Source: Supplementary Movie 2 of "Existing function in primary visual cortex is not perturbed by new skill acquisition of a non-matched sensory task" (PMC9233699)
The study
Awake, head-fixed adult mice learn to earn water by changing the activity of six chosen V1 excitatory neurons, which sets the pitch of a tone. The authors follow the same neurons over days and test their visual responses before and after training.

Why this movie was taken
It is an example trial from session 1, the first training session. Two-photon imaging of GCaMP6f (brighter when calcium rises, a sign of neural activity), expressed in excitatory neurons; grayscale. The task is done in the dark. Three of the six neurons push the tone towards the target and three push it away; a trial lasts up to 10 s. The six yellow circles presumably mark these neurons, but no label says which is which. Acquisition was 15.5 frames per s; only frame numbers (000-127) are printed, so whether every acquired frame is shown is unsure. The view seems cropped from a 620 × 504 µm field; no scale bar. Which mouse is not stated.

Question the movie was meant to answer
What do the circled neurons do during one trial in the first session, and when?

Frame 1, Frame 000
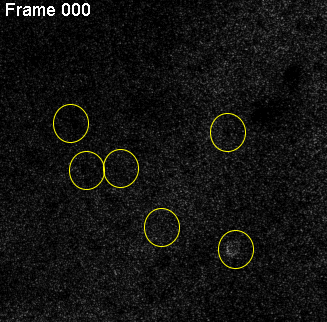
These are excitatory neurons of mouse primary visual cortex, a sparsely firing network that normally relays and reshapes visual input arriving through the thalamus while also receiving local, movement- and arousal-related signals. When such a neuron spikes, calcium enters through voltage-gated channels and binds GCaMP6f, so the soma brightens within about a tenth of a second and fades over several tenths; single spikes may be missed in noise like this. Here the animal sits in the dark, so activity must come mostly from internal and non-visual drive. The interface makes six neurons matter: three push the tone toward reward and three push it away, so success requires a difference between the groups rather than general excitation. In this first session the mouse has had little chance to learn that rule.

At the start, the network is mostly quiet. Only the circled neuron farthest from the touching pair stands out, with a faint, roughly ring-shaped soma, as expected when GCaMP6f fills cytoplasm but is largely excluded from the nucleus. It may be weakly active or simply have higher resting fluorescence; one frame cannot tell. The other five barely differ from the surrounding neuropil. The signal-free patches near one of them are probably blood vessels, which lack indicator.

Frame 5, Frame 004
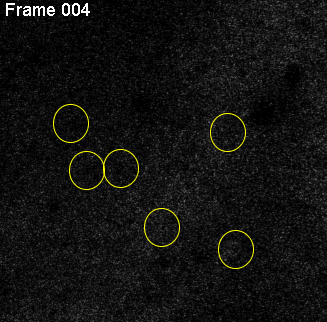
The circled neuron that stood out at the start is returning toward rest: its soma dims step by step and by frame 004 has lost about three quarters of its excess over the neuropil. This favours the tail of a calcium transient over high resting fluorescence, so the cell probably spiked just before the movie began. With no new spikes, pumps and exchangers clear calcium from the cytoplasm and GCaMP6f releases what it bound. If every acquired frame is shown, half the signal goes in about 0.2 s, in line with the indicator's known decay after a brief burst.

The other five circled neurons show no transient, and no uncircled soma lights up. The network is therefore near silence, and the interface has little difference between the groups to read. The fading cell's contribution to the tone should be shrinking. This movie does not label its group, but the study's neuron-selection recording of the same six cells carries a target-threshold marker, and there the marker stays off whenever this cell fires alone, even strongly. It therefore probably belongs to the group that pushes the tone away from the target.

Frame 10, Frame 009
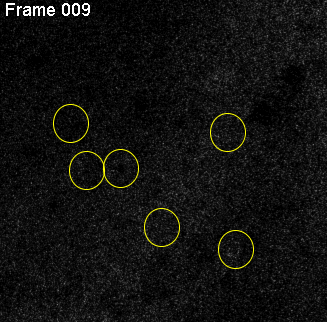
The network stays close to silent, and the only circled neuron with a visible signal is still the one farthest from the touching pair, whose calcium is still clearing. Its soma brightens slightly over 005-007, then slips back to a faint patch by 008-009, with roughly a third of its starting signal left. A spike or two probably added a little calcium on top of the decay, which slows the return to rest, but the bump is only a few times the flicker between frames, so noise cannot be excluded.

The other five circled neurons show no transient. With no coordinated activity in either group, the interface probably has only a small signal to turn into pitch, and nothing here shows the mouse controlling it yet.

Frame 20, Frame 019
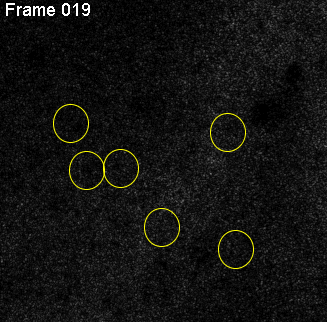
The six circled neurons stay near silence, and the tone still has little activity behind it. The neuron farthest from the touching pair loses its remaining signal: its soma is a faint patch at 009, flickers up slightly near 012 and merges with the neuropil by 017-019, about 0.6 s if every acquired frame is shown. A fall all the way to the level of the neuropil is what calcium clearance after earlier spiking should give, and high resting fluorescence should not.

Outside the chosen set, two tiny spots brighten briefly, one at the field's edge around 011-016 and one beside the lowest-but-one circled neuron around 015-019. Each holds its place over several frames, which argues against photon noise, but both are far smaller than a soma. They are probably local calcium signals in dendrites or axons, or processes passing through focus. Neither shows that a circled neuron fired, and nothing yet suggests the mouse is steering the tone.

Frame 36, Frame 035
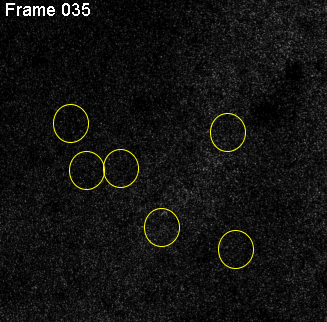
The six circled neurons stay near silence for another 16 frames, about 1 s if every acquired frame is shown. No soma rises and then decays as a GCaMP6f transient should, and the cell farthest from the touching pair does not rekindle, so it probably received no strong new drive. Isolated spikes could still be hidden in the noise. Sparse firing is typical of V1 excitatory neurons without visual input, so the interface still has little difference between the groups to read.

Just outside the circled neuron beside the vessels, a diffuse patch is slightly clearer around 027-032. It was already faintly present at 019 and lacks a soma's outline, so it is probably neuropil or an out-of-focus cell. The vessel gaps merge at 022 and separate again by 027, so tissue motion could explain its change. A tiny streak at the edge of the lowest-but-one circled neuron at 035 is too small to count as somatic firing.

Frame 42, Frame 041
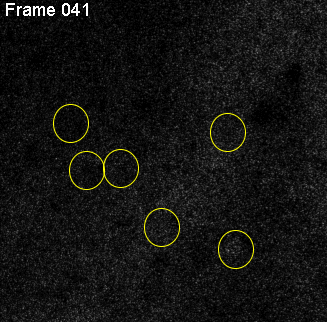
The circled neuron farthest from the touching pair is probably firing again, ending more than a second of near silence if every acquired frame is shown. Its soma is indistinct at 035-037, shows a clear hint of signal at 039-040, and is a soma-sized patch by 041, about half as bright above rest as it was at the start. A rise over two or three frames, roughly 0.15 s, fits calcium entering with a few spikes and binding GCaMP6f. This is the cell that was fading at the start, so it is probably one of the more excitable cells of the set, or one receiving recurrent or arousal-related drive.

The other five circled neurons stay at the level of the neuropil, so the rise is not a general surge. The tissue moved slightly at 036-038 but had settled by 039, before the soma was brightest, so a move into focus is the weaker explanation. If the cell belongs to the group that pushes away from the target, as its behaviour in the selection recording suggests, this should nudge the tone the wrong way, but one cell's activity does not show learned control.

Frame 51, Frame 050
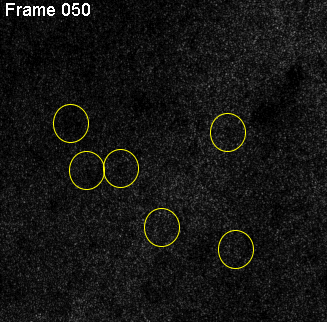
The circled neuron farthest from the touching pair does not build on its rise. Its soma is clearest at 041, weaker over 042-044 and back at the neuropil by 045. If every acquired frame is shown, the signal is gone in about 0.25 s, as expected when a spike or two let in a little calcium and no more follow. The field stays well aligned through these frames, so a focus shift explains the rise and fall less well.

Outside the set, an uncircled neuron near the field's edge, far from the vessels, becomes active: its ring-shaped soma appears abruptly at 043, holds to about 047 and is weaker by 049-050. The ring is indicator-filled cytoplasm around a nucleus. A tiny spot also brightens from 042 to 046, just inside the circle of the pair member nearest the third clustered cell. It lies at the margin of that soma, which itself stays at neuropil level, so it is probably calcium in a passing or attached dendrite or axon.

No other circled neuron fires, so any push on the tone was brief and came from one cell, and nothing suggests control by the mouse.

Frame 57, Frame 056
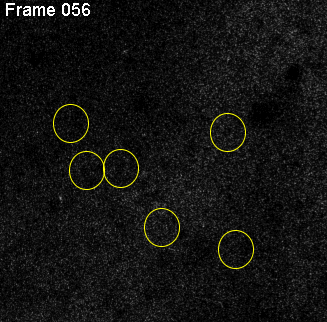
The six circled neurons remain near silence, about 3.6 s into the movie if every acquired frame is shown. None brightens and then decays, and the cell farthest from the touching pair does not follow its brief rise near 041 with another. That fits an isolated spike or two better than the start of sustained firing. The interface therefore still has little difference between the groups to turn into pitch.

Outside the set, the ring-shaped neuron near the field's edge stays faintly above rest, so it is probably still weakly active. The clearest change is a tiny spot a short way from the touching pair that emerges around 052-053, is brightest at 055 and persists at 056. Its return in the same place over several frames argues against photon noise. It is far smaller than a soma, so it is probably calcium in a short stretch of dendrite or axon, though a process drifting into focus is also possible. Neither reading implies that a circled neuron fired.

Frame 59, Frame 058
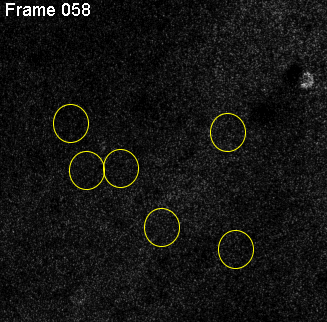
An uncircled neuron beside the vessel gap at the field's edge has probably just fired a burst, the brightest somatic activity so far in this movie. Its soma is at most hinted at in 056, visible at 057 and bright at 058, a rise within about 0.13 s if every acquired frame is shown. That speed fits calcium entering through voltage-gated channels over several closely spaced spikes, and the darker centre fits a nucleus with little GCaMP6f. The vessel gap beside it keeps its contrast while the soma brightens several-fold, so a focus shift is an unlikely main cause; a decay over the next frames would confirm a transient.

The ring-shaped neuron near the opposite edge, first active at 043, brightens again at 057-058. The two could share an arousal- or movement-related input, but they did not start together, and two cells cannot show it. All six circled neurons stay at neuropil level, so the interface, which reads only them, gains nothing from this firing.

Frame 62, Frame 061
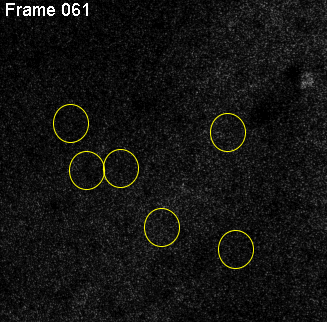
The uncircled neuron beside the vessel gap is firing much less and is clearing its calcium. Its soma is nearly as bright at 059 as at 058, dimmer at 060 and clearly weaker at 061, yet it still keeps about 60% of its peak. Having risen within two frames, it has not returned to rest after three more, about 0.2 s if every acquired frame is shown. Calcium enters quickly during spikes but leaves slowly, through pumps, exchangers and unbinding from GCaMP6f, so this asymmetry supports the burst I proposed. The soma stays in place throughout.

The ring-shaped neuron near the opposite edge stays faintly lit at 059-061, nearly as bright as at 057-058, so a second uncircled cell really is active, at a low level. All six circled neurons remain quiet: neither cell visibly recruited them, and the interface still has little to turn into pitch.

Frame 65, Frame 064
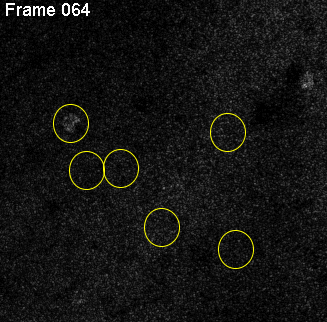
The circled neuron just beside the touching pair has begun to fire, the strongest somatic activity in the chosen set so far. Its soma is invisible at 061, hinted at in 062, distinct at 063 and brighter at 064. If every acquired frame is shown, that is a rise within about 0.2 s, as expected when several spikes let in calcium faster than the cell can clear it. The touching pair does not brighten with it, so a general surge or broad focus shift is unlikely; a decay would confirm the transient.

The uncircled neuron by the vessel gap began firing about six frames earlier, roughly 0.4 s. That is far too long for a direct synaptic link, though a shared slow drive is possible. Its soma hardly dims from 062 to 064, so a few extra spikes may be sustaining it.

With the other five circled cells quiet, one group now outweighs the other. In the study's selection recording of the same six cells, the target-threshold marker came on during every strong bout of this neuron, so its firing here should push the tone toward the target. Whether the mouse intended it cannot be told.

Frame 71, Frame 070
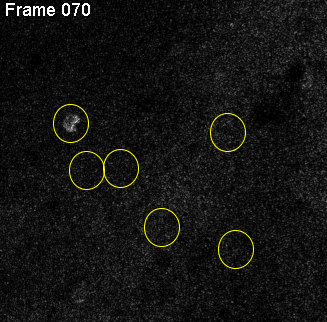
The circled neuron beside the touching pair is still firing, and its calcium is building up rather than clearing. Its soma brightens unevenly from 064 to 069, then jumps at 070, about 0.4 s after 064 if every acquired frame is shown. A single brief burst should have peaked within two or three frames and then faded, so repeated spikes are probably adding calcium faster than pumps and exchangers can remove it.

The uncircled neuron by the vessel gap does the opposite: still bright at 065, it dims from 066 to about a third of its peak at 070, with half its signal lost about 0.5 s after 058. These opposite changes argue against a field-wide focus shift and weaken the shared slow drive I suggested, though cells can respond to one input differently. The ring-shaped neuron near the opposite edge stays faintly active.

The other five circled neurons stay at neuropil level, so one group keeps its advantage. If this cell pushes toward the target, as in the selection recording, the tone should be moving toward reward; spontaneous firing explains that as well as control.

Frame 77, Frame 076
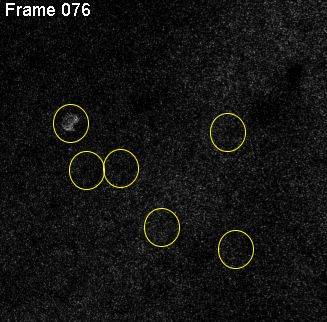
The circled neuron beside the touching pair has passed its peak and is firing less, so calcium clearance is starting to win over entry. Its soma is brightest at 070-071, holds at more than four fifths of that level through 075 and drops to about three quarters at 076, about 0.4 s after 070 if every acquired frame is shown. This begins the decay I was waiting for and strengthens the case for a real transient. So flat a top probably needed further spikes up to about 075, since calcium from one burst would have fallen further by then.

The uncircled neuron by the vessel gap is nearly back to rest: faint through 072, it keeps only about a tenth of its peak by 075-076. The ring-shaped neuron near the opposite edge, lit on and off since 043, also fades after about 073.

The other five circled neurons show no transient. One group therefore still outweighs the other, but its lead is probably shrinking, and with it the push on the tone. The other group has not visibly fired to oppose it.

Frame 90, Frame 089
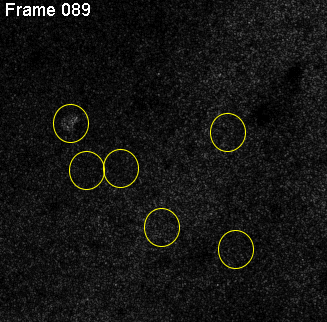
The circled neuron beside the touching pair falls silent for a few tenths of a second and then fires a second burst. Its soma fades to about two fifths of its peak by 079, as calcium is cleared, then brightens again within two frames, 079 to 081, and stays at about three quarters of the first peak through 085 before fading from 086 to a weaker but still distinct patch at 089. Calcium can rise that steeply only if new spikes let it in, so this is a fresh round of firing rather than slow clearance of the first load. The field stays aligned at 077-082 and the neighbouring cells do not change, so tissue motion does not explain the dip and recovery. If every acquired frame is shown, the cell has now been active, in two bursts, for about 1.7 s since 063.

Outside the set, a small patch at the field's edge beyond the vessel gaps brightens at 081-084 and fades; too little of it is in view to call it a soma.

The other five circled neurons stay at neuropil level. One group therefore gave the tone a second unopposed push, now shrinking. Two bursts from one cell could reflect recurrent or arousal-related drive as easily as control.

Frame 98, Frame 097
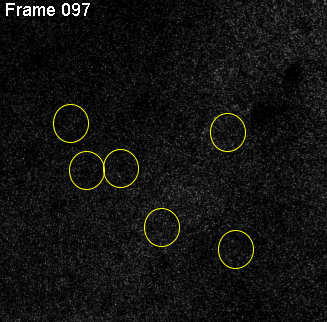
The circled neuron beside the touching pair has now all but stopped firing, and its calcium is being cleared with little new entry to replace it. Its soma is still distinct at 089-090, then weakens through 092-093, is barely visible at 094-096 and merges with the neuropil by 097. If every acquired frame is shown, half the remaining signal goes in about 0.2-0.3 s and most of it in about 0.4 s. That is close to GCaMP6f's known decay after a burst, and a smooth, gradual fade in one cell alone is better explained by clearance than by motion.

No other circled neuron takes over, so the one-sided push on the tone is probably ending about 6.3 s into the movie. One cell's activity rose and lapsed without visible partners, which gives no evidence of coordinated control by the mouse.

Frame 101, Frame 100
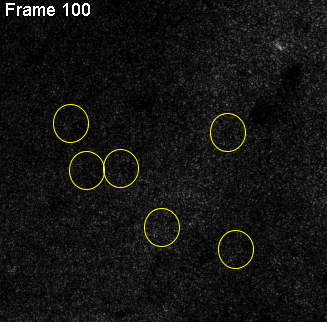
All six circled neurons are now at or near rest, so the interface again has little difference between the groups to turn into pitch. The neuron beside the touching pair does not rekindle after its long bout, so the drive that sustained it has probably lapsed, and no other chosen cell fires visibly in its place or against it.

The one clear change is outside the set. A small, elongated structure beyond the vessel gaps is absent at 097-098, hinted at in 099 and distinct at 100, a rise within about 0.13 s if every acquired frame is shown. That speed fits calcium entering and binding GCaMP6f, but the structure is smaller than a soma, so it is probably a stretch of dendrite or axon, or the edge of a neuron lying mostly out of focus. The rest of the field shows no matching jump, so a process moving into focus is the weaker reading. Persistence in place followed by decay would favour calcium.

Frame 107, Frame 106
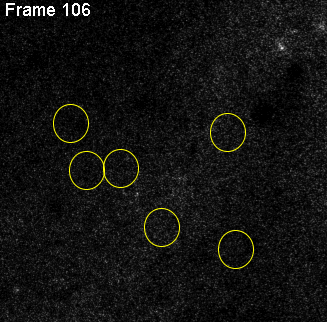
The six circled neurons stay silent for about another 0.4 s if every acquired frame is shown, so neither group gives the interface a visible lead. The neuron beside the touching pair does not fire again.

Outside the set, the small structure beyond the vessel gaps stays active. It holds its place from 100 to 106, which rules out photon noise, but it does not follow a simple decay: it shrinks from a short streak to a compact point by 102-103, weakens at 104-105 and brightens again at 106. A decay followed by a fresh rise fits renewed calcium entry, into a stretch of dendrite or axon or a partly out-of-focus cell. A process moving through focus could also change its outline, but the rest of the field does not shift with it.

At 106 the patch at the field's edge nearby, briefly lit at 081-084, brightens again, and a tiny spot far from it, near the opposite edge, is visible from 104. Neither can be identified as a soma, and neither would move the tone.

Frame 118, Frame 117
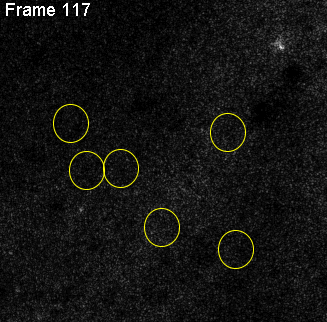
The six circled neurons remain near rest for another 0.7 s if every acquired frame is shown, so about 7.5 s in, the interface still has little difference between the groups to read. None shows a rise and decay, and the neuron beside the touching pair does not resume its earlier bout.

Outside the set, the small structure beyond the vessel gaps is still active, now about 1.1 s after it appeared. It is bright at 107-108, weaker at 110, brightest of all at 112-114 and fading steadily by 117. A brief burst should have largely decayed by now, so repeated calcium entry is likely, in at least three rounds since 100. The field keeps its alignment through the dip at 110, which makes a chance focus shift a weak explanation. A faint halo around its compact core spreads over about the width of a soma, which hints at a partly out-of-focus neuron rather than an isolated process.

The edge patch and distant spot from 106 peak at 107, fade by about 112 and recover weakly over 114-117; neither is clearly a soma. Another tiny spot, between the touching pair and the field's edge, emerges at 115-117.

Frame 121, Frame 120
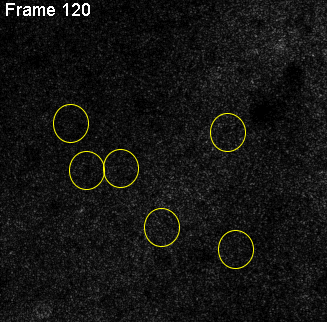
The small structure beyond the vessel gaps is losing its calcium input. It is still bright at 118, clearly dimmer at 119 and a faint smudge at 120, the continuation of a steady fade since 113. If every acquired frame is shown, half the signal went in about 0.3 s and about three quarters by 120, an ordinary GCaMP6f decay once calcium entry stops. The field stays aligned at 118-120, so clearance explains the fade better than a focus shift.

At the field's edge far from the vessels, an uncircled neuron appears as a faint ring, only hinted at in 117, visible at 118-119 and weaker at 120. It is a different cell from the ring-shaped neuron active from 043. The ring fits indicator-filled cytoplasm around a nucleus, and the quick rise and immediate fade fit a few spikes.

All six circled neurons stay at neuropil level about 7.7 s in, so the interface still has little to turn into pitch.

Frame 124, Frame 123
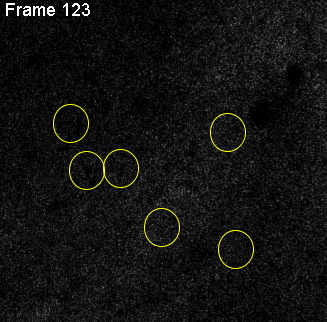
The network has slipped back to near silence, with all six circled neurons at neuropil level about 7.9 s in if every acquired frame is shown. Neither the cell beside the touching pair nor the one farthest from it fires again, so the interface still has little difference between the groups to read.

Outside the set, the small structure beyond the vessel gaps finishes its decay to a faint smudge by 122-123, still slightly above its level before 099, as expected while the last calcium is cleared after repeated entry.

The ring-shaped uncircled neuron at the field's edge also loses its outline, weaker at 121 and only a diffuse patch by 123. A decay after a few spikes fits, though with so weak a signal, motion of a resting soma cannot be excluded.

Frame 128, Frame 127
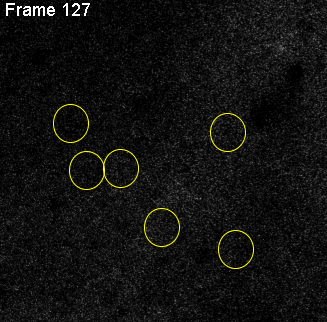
The chosen neurons end the movie as they spent most of it, near silence: none rises above the neuropil from 123 to 127, so the interface still has little difference between the groups to read. The diffuse patch left by the uncircled ring-shaped neuron also fades, as expected if its calcium has cleared. The structure beyond the vessel gaps stays faintly above rest and may be brightening again at 127, too weakly to call.

Across the movie, only the neuron beside the touching pair fired for long, in two bursts from about 063 to the early 090s. The one farthest from that pair was probably active at the start and briefly near 041. The two did not visibly overlap, and the other four showed no clear transient. Judged by the selection recording of the same cells, the long-firing neuron pushes toward the target and the other probably away from it, so the balance here swung toward reward, mainly through one cell. That could be chance in a first session; one trial cannot exclude control. The clip's end does not mark a failed trial: the last-session clip of the same cells runs longer than 10 s at the stated rate, so these clips probably include time outside the trial. The outcome is not shown.

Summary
Excitatory neurons in V1 convert synaptic input into spikes. Each spike admits calcium, which GCaMP6f reports as a quick rise and slower decay. The interface turns the difference between two groups of three neurons into pitch. In the dark, the drive must be mostly non-visual, and this network fired sparsely. Times assume that every acquired frame is shown; neighbouring frames share some noise, so onsets are good to about one frame.

The circled neuron farthest from the touching pair was finishing a transient at the start and was near rest by about 1.1 s (017). It probably fired briefly near 2.6 s (039-044). An uncircled ring-shaped neuron near the field's edge was weakly active on and off from about 2.8 to 4.7 s (043-073). An uncircled neuron beside the vessel gap burst at about 3.7 s (057-058) and had nearly decayed by 4.9 s. The circled neuron just beside the touching pair began firing at about 4.0 s (062-063), peaked near 4.5 s (070-071), fell to about two fifths by 5.1 s (079), burst again at 5.2-5.5 s (081-085) and faded by 6.3 s (097). A small uncircled structure was then active in at least three rounds from about 6.5 to 7.7 s (100-120). The circled cells stayed quiet to the end at about 8.2 s (127).

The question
The movie answers this partly. One circled neuron, just beside the touching pair, had a clear bout of two bursts: onset at 062-063, first peak 070-071, dip at 079, second burst 081-085, fade to 097. The neuron farthest from the pair was probably active before or at 000, fading by 017, and briefly at 039-044. The other four, including both cells of the pair, showed no clear transient, although single spikes could be hidden in the noise: in mouse V1, most events of one or two spikes go undetected under population-imaging conditions (PMC8060029). The two active cells did not visibly overlap.

This clip shows no group labels, tone or outcome. The study's selection recording of the same six cells does carry a target-threshold marker. It lit during all three strong bouts of the neuron beside the pair, and never in the frames when the farthest neuron fired strongly. If the groups were the same in training, the long bout here pushed the tone toward the target and the farthest cell probably pushed away. In the two later-session clips, the same neuron's main bout also starts about 65 frames (4.2 s) before the clip ends. The clips may therefore be cut at a fixed delay after a target hit, in which case this bout earned the reward; that is a guess. One trial cannot separate control from spontaneous firing.

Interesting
1. The long-firing neuron was active in two bursts over about 1.5-2 s without visible partners in the chosen set, and it also dominates the later-session clips. Recurrent input or arousal could drive it, or the tone could feed back on it. I am confident of the two bursts, but not of their cause. Comparing its bouts with pupil size, running and tone, including sessions with the tone disconnected, would help separate these.

2. The uncircled neuron beside the vessel gap burst about 0.4 s before that bout, and it also rose before this neuron's first burst in one later clip, but in the last-session clip it fired several times without it. A shared slow input is possible, but coincidence remains likely and confidence is low. Correlating the pair across many trials against time-shuffled data, then stimulating the first cell optogenetically, would test for coupling.

3. The small structure beyond the vessel gaps brightened repeatedly for about 1.3 s, with a soma-sized halo. The same site is most active after the long-firing neuron's main bout in both later clips, and quiet in the selection recording. It could be a dendrite or a partly out-of-focus neuron that responds after a target hit, for example to reward or licking. I am confident the signal is calcium, moderately sure of the order and unsure of the cause. Aligning its activity to reward and lick times across trials, and multi-plane imaging to find its soma, would test this.

